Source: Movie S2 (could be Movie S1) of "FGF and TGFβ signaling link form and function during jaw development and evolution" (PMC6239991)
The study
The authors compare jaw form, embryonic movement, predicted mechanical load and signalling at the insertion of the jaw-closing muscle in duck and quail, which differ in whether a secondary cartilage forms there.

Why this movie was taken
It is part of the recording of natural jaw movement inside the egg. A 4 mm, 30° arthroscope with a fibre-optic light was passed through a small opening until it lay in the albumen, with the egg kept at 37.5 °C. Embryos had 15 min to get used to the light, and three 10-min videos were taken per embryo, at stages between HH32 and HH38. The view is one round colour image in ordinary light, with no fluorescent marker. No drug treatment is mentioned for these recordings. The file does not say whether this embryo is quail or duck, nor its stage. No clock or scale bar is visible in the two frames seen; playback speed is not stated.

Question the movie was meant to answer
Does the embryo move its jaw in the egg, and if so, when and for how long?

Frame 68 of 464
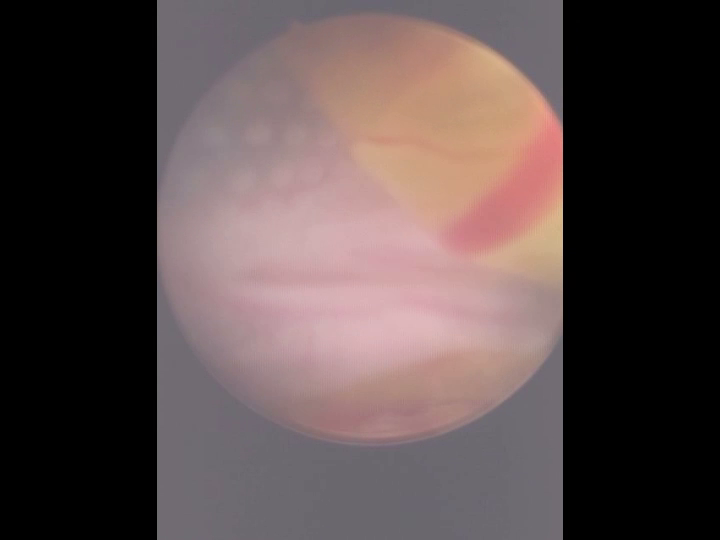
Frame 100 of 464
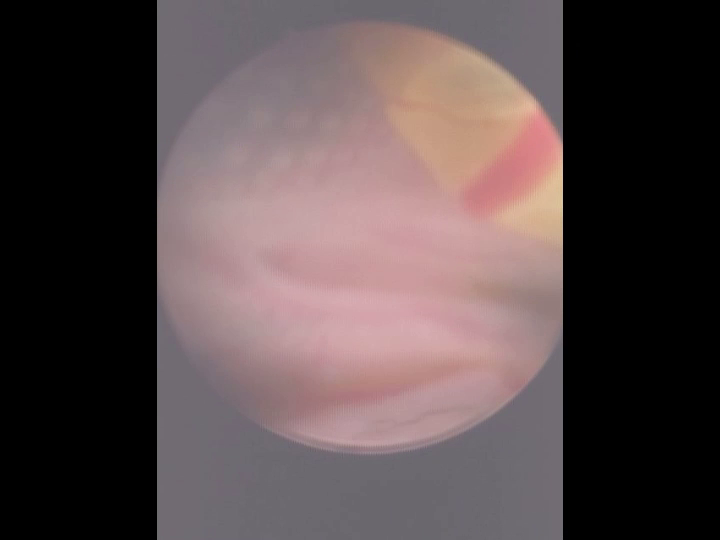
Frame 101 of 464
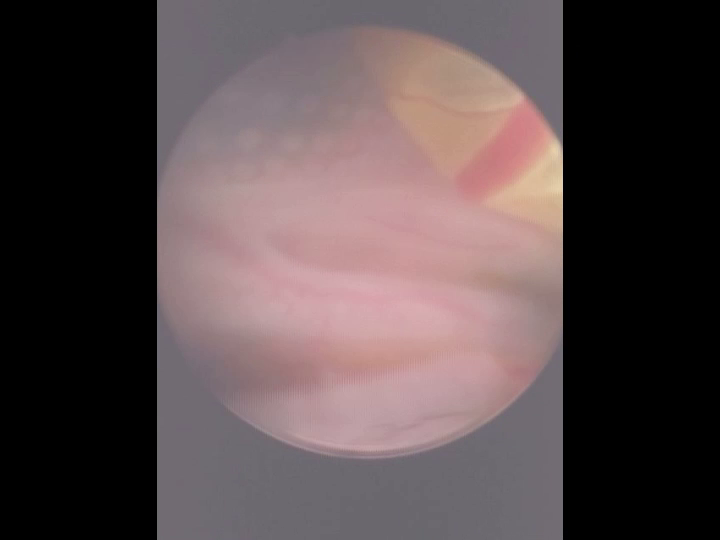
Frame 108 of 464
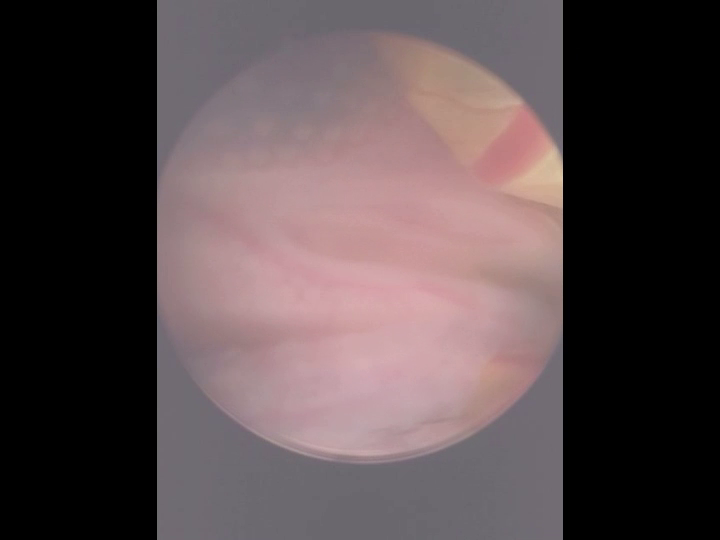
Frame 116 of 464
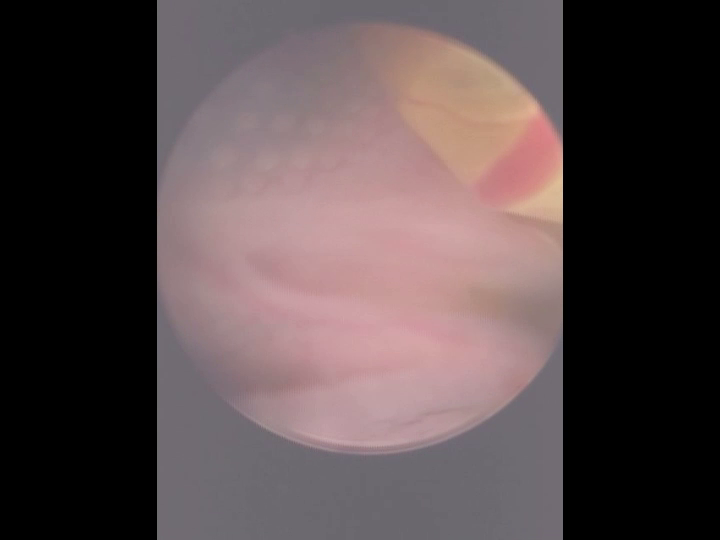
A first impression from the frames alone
One very long held gape, ended by a fast closure, instead of repeated open-close cycles. Seen: the jaws lie together to about frame 66, part at 67-73, are still clearly gaping at 93, 133, 186 and 239, and are shut at 265, with the fastest closing at 259-263 by my earlier notes. The gape is held through a limb stroke and a quiet period. Known: jaw and body movements at these stages are usually described as spontaneous bursts. Inference: an open jaw may be a low-effort resting posture, so adductor loading at its insertion would come in rare, brief pulses. Loading history would then depend on how many closures occur, not on the total time the jaw is out of its closed position. The muscles responsible are not visible.

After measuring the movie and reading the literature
Quail embryo makes one slow, held gape
In one short clip an embryo, almost certainly a quail at stage HH38, opens its beak once, keeps it open through two head movements, begins to close slowly and finishes with a quick step; whether the open jaw is a resting posture was not tested and cannot be tested here.

What cannot be tested comes first. Whether an open jaw is a cheap resting posture needs EMG or a paralysed recording, and how often the jaw cycles needs the full 10-minute videos. Neither is available, so the mechanism and loading claims stay untested.

What is seen is one gape in one embryo. The beak really opens: the mouth interior darkens and yolk shows between the tips. The distance between the red streaks on the two jaws rises from about 23 px to 58 px between frames 66 and 75, peaks at 108 px at 130, stays near 95 px through 141-197, falls slowly to 67 px at 258 and then quickly to 38 px at 265. Shifted seeds and a second column give a similar course, and the later shut jaw measures 15-28 px. Dips during the two head lifts mostly disappear when distance to the mouth corner is allowed for; the approximate angle is then 26-29 degrees from 110 to 215.

The first reader was right about a long gape held through head movement and about a fast step at 259-265. Three measurements go against the wording. The gape is a ramp, plateau and decline rather than one level. The fast step is 40% of the closing in one column and about 60% in the other, so much of the closing is slow. And closing is hardly faster than opening (6.7 against 5.7-6.0 px/frame). In the last step the lower jaw moves while the upper barely does, so it is not head roll.

The one other movie, probably duck, also shows one long gape, but opens and closes at equal peak speed. The long gape therefore appears in 2 of 2 movies, one event each, and the snap in 1 of 2. Both clips were presumably chosen to show a gape, and neither has a clock.

Mirrored frames look like Fig. 2A and B, labelled quail HH38 (by eye). Duck secondary cartilage has already formed by HH36 and quail form none here, so this clip cannot speak to loading at induction. The paper scores periods from first movement to 5 s after the last, not time spent open, and already argues that quality of loading matters more than frequency.

Slow single openings and rapid beak clapping are known in chick, as cited in PMC10525827, although openings were rare there at baseline. What is left as new is a within-gape time course from one embryo. My literature search was short and limited to open papers.

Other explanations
1. Low-effort resting gape with adductor loading only in rare pulses (first reader): about 0.12, untested. For: angle near 26-29 deg through two head lifts. Against: the closed state is also held (frames 1-56 and after 265), the angle declines from about 215, and about half of the closing is slow.
2. Sustained depressor activity or a yawn-like opening: about 0.2, as a mechanism inside the best explanation; untested. Yawn criterion (PMC3503956: opening longer than closing) is not cleanly met because of plateau and slow decline.
3. Head roll: under 0.05 for the gape itself; it contributes to apparent change at 56-75, when the head turns.
4. Response to the recording: about 0.1. In chick embryos wide beak opening follows noxious pinch (PMC10525827); not excludable.
5. Splice or frozen frames: not supported.
Figures 1, 3, 4 and 5 are rough and not mutually exclusive.

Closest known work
Nearest: PMC6239991 (opened in passages): same recording, and apparently the same gape in Fig. 2A, B. Left as new: only the within-gape time course of one embryo.
PMC10525827 (opened in passages): chick ED9-18, beak angle and distance tracked at 50 frames per second and summed over 30 s; separates mandibulation, beak opening and wide beak opening; cites Hamburger and Oppenheim for slow single openings at the end of day 18 and for rapid beak clapping. Same: beak angle over time, slow single openings. Differs: chick, slow openings reported at a later stage, noxious stimulus, hold not analysed. It counts against my 'ordinary' reading that beak opening was rare at baseline in those chicks (10% of animals).
PMC9490420 (opened in passages): cites beak clapping from day 9 and links it to jaw tendon cells; no kinematics.
PMC12782372 (opened in passages): wide beak opening almost absent at baseline in ED17 chick.
PMC3503956 (opened in passages): human fetal mouth openings classed by opening and closing times.

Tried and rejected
Apparent partial closures at 98-115 and 203-213 in the fixed column mostly vanished after correction for mouth-corner position. My first estimate that the fast step is a third of the closing was too low: 40% at x = 420 and about 60% at x = 400. Heartbeat as clock: no usable peak. Slit-edge tracking was not used for the main movie because the palate blurs the upper edge. Duck slit edges are seed-guided and noisy (121 to 104 px between frames 145 and 151). The first x = 400 run failed with an error in a check and was rerun in a check.

